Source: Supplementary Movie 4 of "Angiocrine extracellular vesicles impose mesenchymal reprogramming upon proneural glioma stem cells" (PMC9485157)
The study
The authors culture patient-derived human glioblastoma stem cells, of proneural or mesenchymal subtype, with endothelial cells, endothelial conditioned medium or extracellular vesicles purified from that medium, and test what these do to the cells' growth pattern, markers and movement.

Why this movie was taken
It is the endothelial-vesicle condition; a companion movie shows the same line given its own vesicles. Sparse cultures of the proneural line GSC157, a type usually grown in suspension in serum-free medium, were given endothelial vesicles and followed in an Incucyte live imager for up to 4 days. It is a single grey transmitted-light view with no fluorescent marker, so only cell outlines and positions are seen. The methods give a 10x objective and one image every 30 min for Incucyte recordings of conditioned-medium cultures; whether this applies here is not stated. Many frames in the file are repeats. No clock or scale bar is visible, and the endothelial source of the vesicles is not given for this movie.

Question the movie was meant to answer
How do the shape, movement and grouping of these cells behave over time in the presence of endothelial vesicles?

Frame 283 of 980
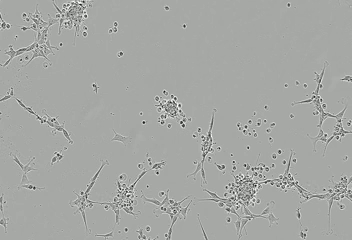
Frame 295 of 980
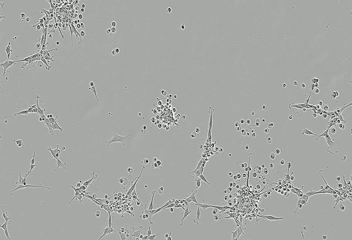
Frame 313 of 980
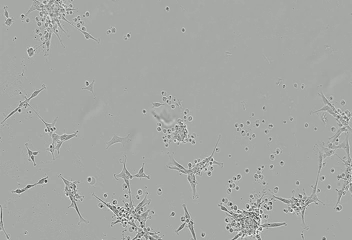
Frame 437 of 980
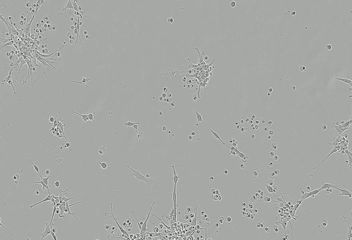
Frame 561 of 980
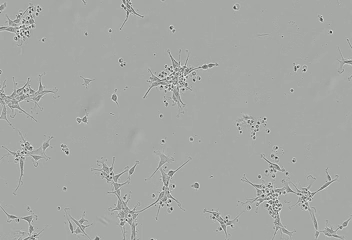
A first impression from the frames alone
Seemingly idle round cells draw together before any clear carrier is present. Seen: the patch is loose, with gaps between most cells, at 283-391. It is tighter at 447-475, looser again at 502-558, and a compact column at 614-642, with no obvious spindle across it in most of these frames. A faint flattened outline touches its edge at 561. Inference: either the round cells make weak contacts and small movements, or a very thin spread cell lies among or under them and pulls on them. A hidden thin cell would also explain why the whole patch could later be moved as one. The patch is therefore not inert debris, although drift or membership changes could contribute.

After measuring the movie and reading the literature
Left-behind round glioma cells slowly regroup
One patch of round tumour cells left behind by a moving clump became tighter over many images as cells shifted a few at a time and joined or left; what moves them, and whether they are alive, is not shown.

What cannot be decided comes first. There is no viability or membrane stain, and images are perhaps 20 minutes apart, so whether these round cells are alive or move themselves is untested. The tightening could not be split firmly between movement and membership, and moves showed no significant inward bias (p=0.06, 45% of 96 inward).

What is seen concerns one patch. A large clump of GSC157 cells slid downward at frames 249-267 and left round cells behind. Mean nearest-neighbour spacing in that patch fell from 5.9 to 3.3 pixels by frames 601-643, while a fixed pair nearby held its spacing. The reported loosening at 502-558 is a wider outline with more cells at the rim; spacing does not increase. Two other groups in the movie behaved differently: one tightened weakly, one did not.

The movement is piecemeal. In 41 of 98 images no patch cell moves more than 1.5 pixels, and never more than four do; the fixed pair has 0 of 194 steps over 1 pixel. Over the whole period, though, 20 of 24 tracked cells make at least one larger step, so the patch is not a static core with a few movers. Of 57 larger steps, 49 show no spindle, clump or thin cell in view and 8 do. One lone round cell crosses open ground and docks at 533-557, and one leaves the left side at 563-583. Cells followed through a window did not generally close up, so joining and leaving may carry much of the tightening.

A hidden thin cell pulling the whole patch is the weaker idea, because moves are few at a time. Real thin cells raise local texture where they appear, and patch texture does not rise as it tightens, but single images vary and a small cell directly underneath cannot be excluded. Later transport needs no hidden cell: a visible spindle draws the column in at 647-661.

With own vesicles, loose round cells around a sphere also move, so nothing ties this to endothelial vesicles. The paper reports motility, webs and round-elongated-round movement but, in the text and figures opened, not this regrouping; Supplementary Fig. 8 was unavailable. Neural stem cells are already known to move and stick on contact. The finding is real in part, ordinary in kind and rests on one patch.

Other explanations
1. Passing carriers acting in or between images (about 15%). For: 8 of 57 larger steps have a spindle, clump or thin cell in view; a right-hand cell is met by a clump at 575-579. Against: 49 of 57 do not, though a brief visit between images would be missed.

2. Hidden thin cell under or among the patch (about 12%). For: real thin cells cross here at 361, 557 and 561. Against: at most 4 cells move per image. Thin cells raise local texture where seen: 7.1 against 0.6 (361/365), 4.9 against 1.4 (561/563, unequal mask), 1.9 against 0.86 (557/553). Patch texture does not rise as it tightens: windowed median 3.15 at the start, 2.54 at the end. But single images at 283 (1.94) and 447 (1.99) are as low as the final column (1.6-2.1), and some mid-period images are higher (3.3 at 343, 3.8 at 545), so this test is weak. The crops include cell halos, and a small cell fully beneath the group is not excluded. The later pickup does not need one: a visible spindle touches the column and draws it in at 647-661.

3. Membership or edge loss as the main cause of tightening (about 12%). For: the split in a check allows it, and 391-445 is dominated by it (-1.56 against +0.74). Against: individual cells do relocate. This would meet part of the first reader's refutation condition.

4. Stage shift, focus or drift (about 1%). Against: 0 of 194 fixed-pair steps exceed 1 px in the same images. Only one fixed pair served as control.

All inert and unmoved debris is refuted (20 of 24 tracks move); dead cells moved by something unseen are not.

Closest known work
Nearest: PMC3367915 (opened by passages). Neural stem/progenitor cells and neurospheres are described as motile and aggregating even at low density, with irreversible adhesion within about 5 s at 4-6 micrometre approach. Same: round neural-type cells meet and stick. Differs: not glioma, no endothelial vesicles, no abandoned patch. What is left as new is only the setting: one patch of round glioma cells left by a moving clump in a vesicle-treated culture.

PMC4366230 (opened by passages): tumour aggregates, including a U87-derived line, coalesce in Matrigel through facilitator and probe cells. Resembles the later spindle pickup; 3D and aggregate-level.

PMC13248798 (opened by passages): adherent cells gather inert microgels by 'snowballing'. Closest to the carrier rival; inert cargo.

PMC5325344 (abstract only): glioma adherent and sphere states are reversible.

PMC8074759 (abstract only): protrusions bring floating A549 cells together.

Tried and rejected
Loosening at 502-558: not in NN, only outline. Active attraction: p=0.06, 45% of 96 moves inward. Whole-patch pull: at most 4 cells per image. 'Only a minority ever move' (my earlier reading): withdrawn, 20 of 24 tracks have a step over 2 px. 'Most tightening comes from movers': not established, split inconclusive. 'Texture lowest when tightest': narrowed, since 283 and 447 are as low. Stage artefact: rejected. Specific to endothelial vesicles: not supported; Movie 3 groups give 54%, 45% and 34% of steps over 1 px, but crowding, mislinking, residual shift and doublet rotation inflate these, and many scattered Movie 3 cells look nearly fixed, so rates were not compared. Blank-field texture reference: uninformative, the field contained cells.

